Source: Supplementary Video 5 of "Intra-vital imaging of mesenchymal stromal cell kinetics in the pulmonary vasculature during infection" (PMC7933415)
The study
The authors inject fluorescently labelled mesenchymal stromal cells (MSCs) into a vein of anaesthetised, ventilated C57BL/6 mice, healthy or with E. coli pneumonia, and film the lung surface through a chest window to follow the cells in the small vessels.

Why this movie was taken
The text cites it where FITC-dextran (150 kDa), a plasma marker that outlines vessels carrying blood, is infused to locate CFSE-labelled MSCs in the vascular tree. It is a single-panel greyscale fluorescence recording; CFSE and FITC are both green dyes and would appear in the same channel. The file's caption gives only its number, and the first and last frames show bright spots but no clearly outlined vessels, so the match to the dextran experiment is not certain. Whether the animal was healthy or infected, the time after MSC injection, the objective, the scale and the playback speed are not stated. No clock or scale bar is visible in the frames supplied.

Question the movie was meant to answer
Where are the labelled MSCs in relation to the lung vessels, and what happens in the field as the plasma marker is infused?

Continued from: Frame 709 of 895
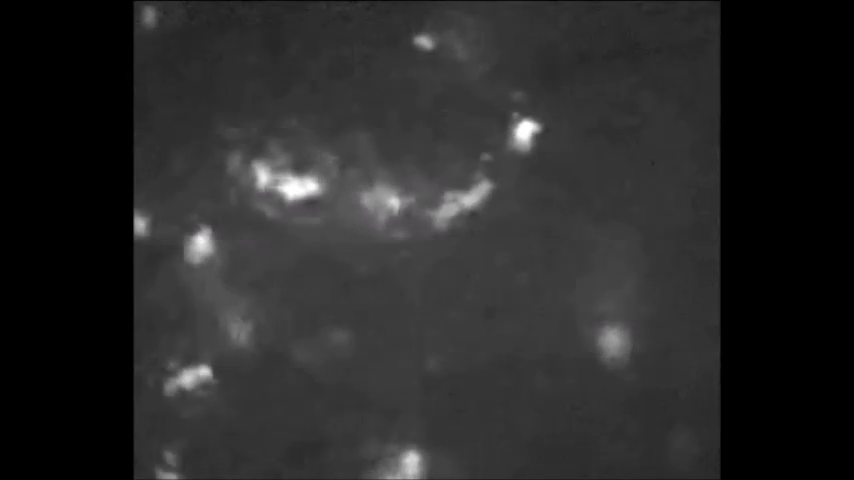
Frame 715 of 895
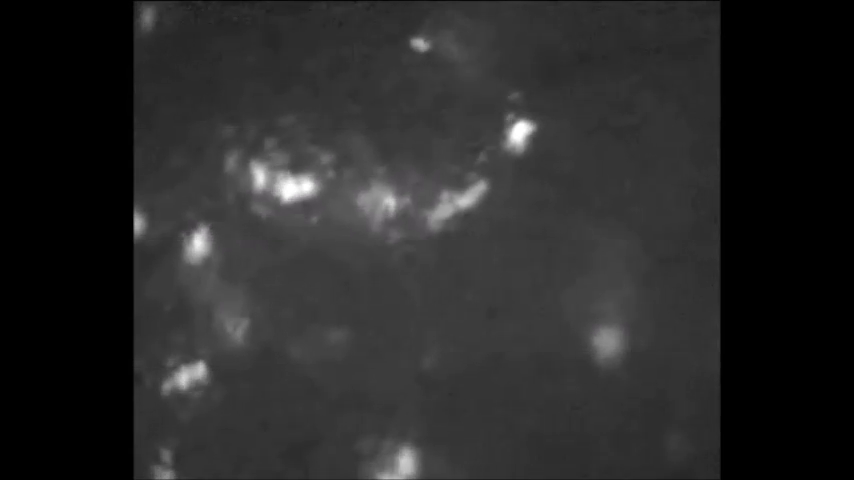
The lung is probably finishing its recoil toward rest, and the labelled bodies ride with it. They drift slowly together in one direction, and the curved series keeps its order. Those on the far side, including the isolated body, move slightly more than those on the near side, so the tissue may be shortening a little as it deflates, though the difference is small.

The bodies' fine structure becomes clearer in a single step across the field, so improved image detail explains it better than cells breaking up. The pair at the curve's end shows a clearer gap, so my last note's "joined" was too firm, and its surrounding strands now look more like specks. Further specks lie between the rod and the next bright body. Cell fragments, fine MSC processes or label in phagocytes could produce these.

The dim streak still leads to a blurred body, now faintly V-shaped, perhaps an MSC straddling a capillary branch. FITC-dextran outlines no continuous lumen, so the curve remains only suggestive of a vessel.

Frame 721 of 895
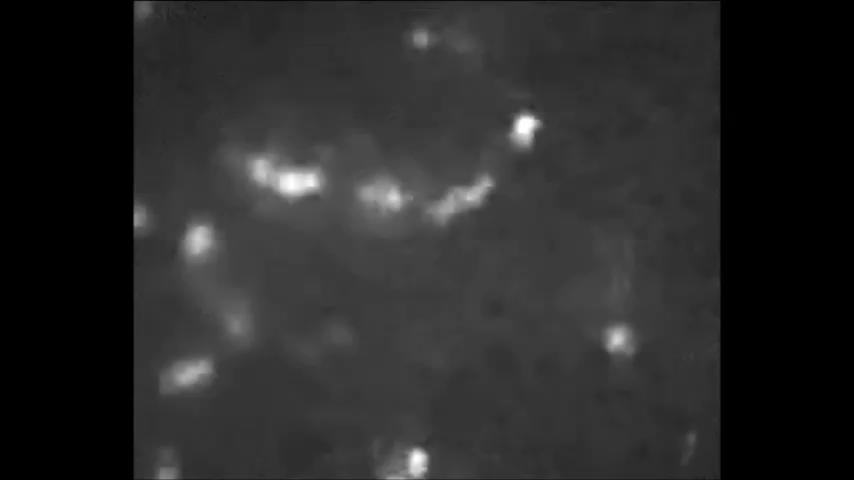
The lung makes another stroke in this field and now appears to be holding at the displaced position, with its labelled bodies still lodged. After a slight backward drift, most bodies blur within a few frames and then largely refocus, while the curved series keeps its order. The far side, including the isolated body, moves roughly two to three times as far as the near side, so the field widens slightly. This probably reflects stretch during inflation and supports the shortening suggested on recoil, though tilt could contribute.

The isolated body stays sharp while the others blur, and a slender body near it resolves from a faint patch, so both probably lie at another depth. The specks around the curve's end pair and the V-shaped body's outline disappear into defocus, so nothing has fused or been cleared.

Faint parallel streaks emerge from a haze beside the isolated body and persist over the last frames. They might be edges of a small vessel holding FITC-dextran, or a drawn-out cell, but they are too weak to show a perfused lumen.

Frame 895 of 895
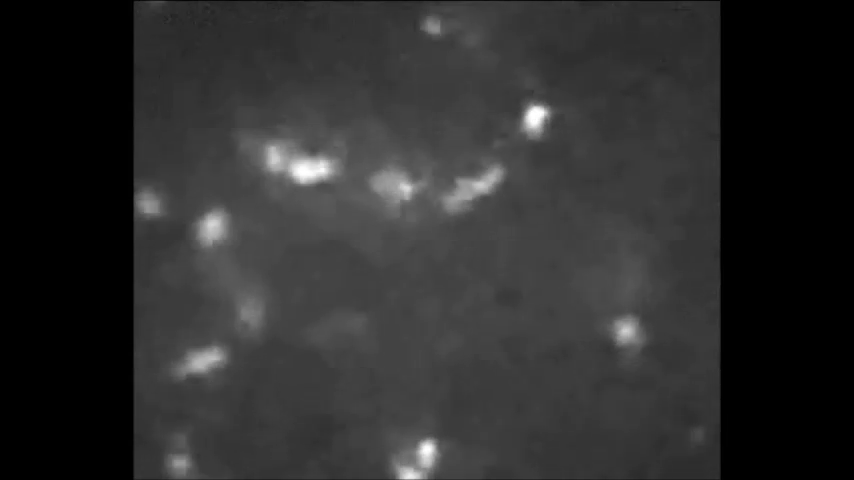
Two more waves of plasma marker have crossed the lung's capillary bed while the MSC-like bodies stayed lodged. The tissue brightens from about frame 753 to a peak near 763, and again, most strongly of all, from about frame 827 to a peak near 839, each time losing half the gain over about one stroke. Both waves fill the same places first: the tissue below the middle of the curve, patches beside the V-shaped body and near the isolated body, and a narrow band running toward the outermost body of the curve. The area within the curve follows about four to five frames later. This repeated order marks fixed supply routes carrying FITC-dextran, and the band is probably a small vessel out of focus. The haze beside the isolated body lies near an early territory, so a deeper vessel there remains plausible.

The late filling around the curve could mean that its cells impede a feeding vessel, but tissue without bodies also fills late, so this is a guess. At the last peak, small dark spots dot the bright tissue, probably alveolar air spaces outlined by filled capillaries.

After each wave the tissue stays paler than before, as retained plasma dextran should make it. After many strokes the curved series keeps its order and the halo of specks and V-shaped body recur at rest, so retention in this third field is much better supported. No lumen wall is traced around any cell.

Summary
Lung capillaries form a dense mesh around the alveoli, and in other work injected MSCs are retained in these microvessels [PMC9699424], largely because of their size [PMC11606219]. This movie shows three fields, with cuts near frames 520 and 690. In each, MSC-like bodies ride out and back with the tissue on a regular stroke of about 17 frames, most likely the ventilator, and keep their neighbours. Bodies blur and sharpen with the stroke, so their apparent swelling and merging are focus effects. The first field also creeps slowly; the third shifts off its rest position near frame 735 and is back by about frame 785, without losing its pattern.

The tissue brightens in five separate waves, peaking near frames 169, 393, 589, 763 and 839. Each rises over roughly 10 to 20 frames and loses half its gain over about one stroke. Within a field the waves fill the same patches in the same order, and after the later four the tissue settles paler than before. These are most likely boluses of FITC-dextran crossing perfused capillaries and then diluting into the plasma. Camera gain is contradicted, because tissue rises by about 30 to 70% while moderately bright bodies rise by only about 7 to 11%. Elapsed time is unknown.

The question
Partly. The labelled bodies are retained over many strokes in each field (compare frames 1 and 175, 539 and 611, 691 and 895), and none clearly moves when the marker passes. The marker fills the tissue around them patch by patch (frames 383, 577 and 829), so the beds that hold them are at least partly perfused. It does not show each cell inside a vessel, because capillaries are not resolved and no lumen wall can be traced around a body. The curved series with its rod-like body, and an early-filling band that runs toward its outermost member, suggest MSCs in or beside one small vessel, but this is inference. Blocked flow is not shown.

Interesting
First, filling is uneven and repeatable: late patches lag early ones by about four to ten frames, in the same order each time two waves cross one field. Fixed differences in supply path or resistance would do this. Confidence is high for the pattern and moderate for dextran as its cause; logged injection times and a red dextran separate from CFSE would test it.

Second, tissue within the curved series and beside the upper file of three fills late. Lodged MSCs may slow their own feeding vessel; in other work dye failed to reach some lung regions surrounded by injected MSCs [PMC9699424]. Some body-free tissue is just as late, so confidence is low. Filling maps before and after MSC injection, with tracked red cells, would test it.

Third, specks around some bodies recur at rest, as in the halo beside the curve's end pair. They could be MSC fragments, thin processes, or label taken up by phagocytes. Their persistence is fairly secure, their identity is not; membrane-labelled MSCs with macrophage and neutrophil markers, imaged in depth, would separate these.

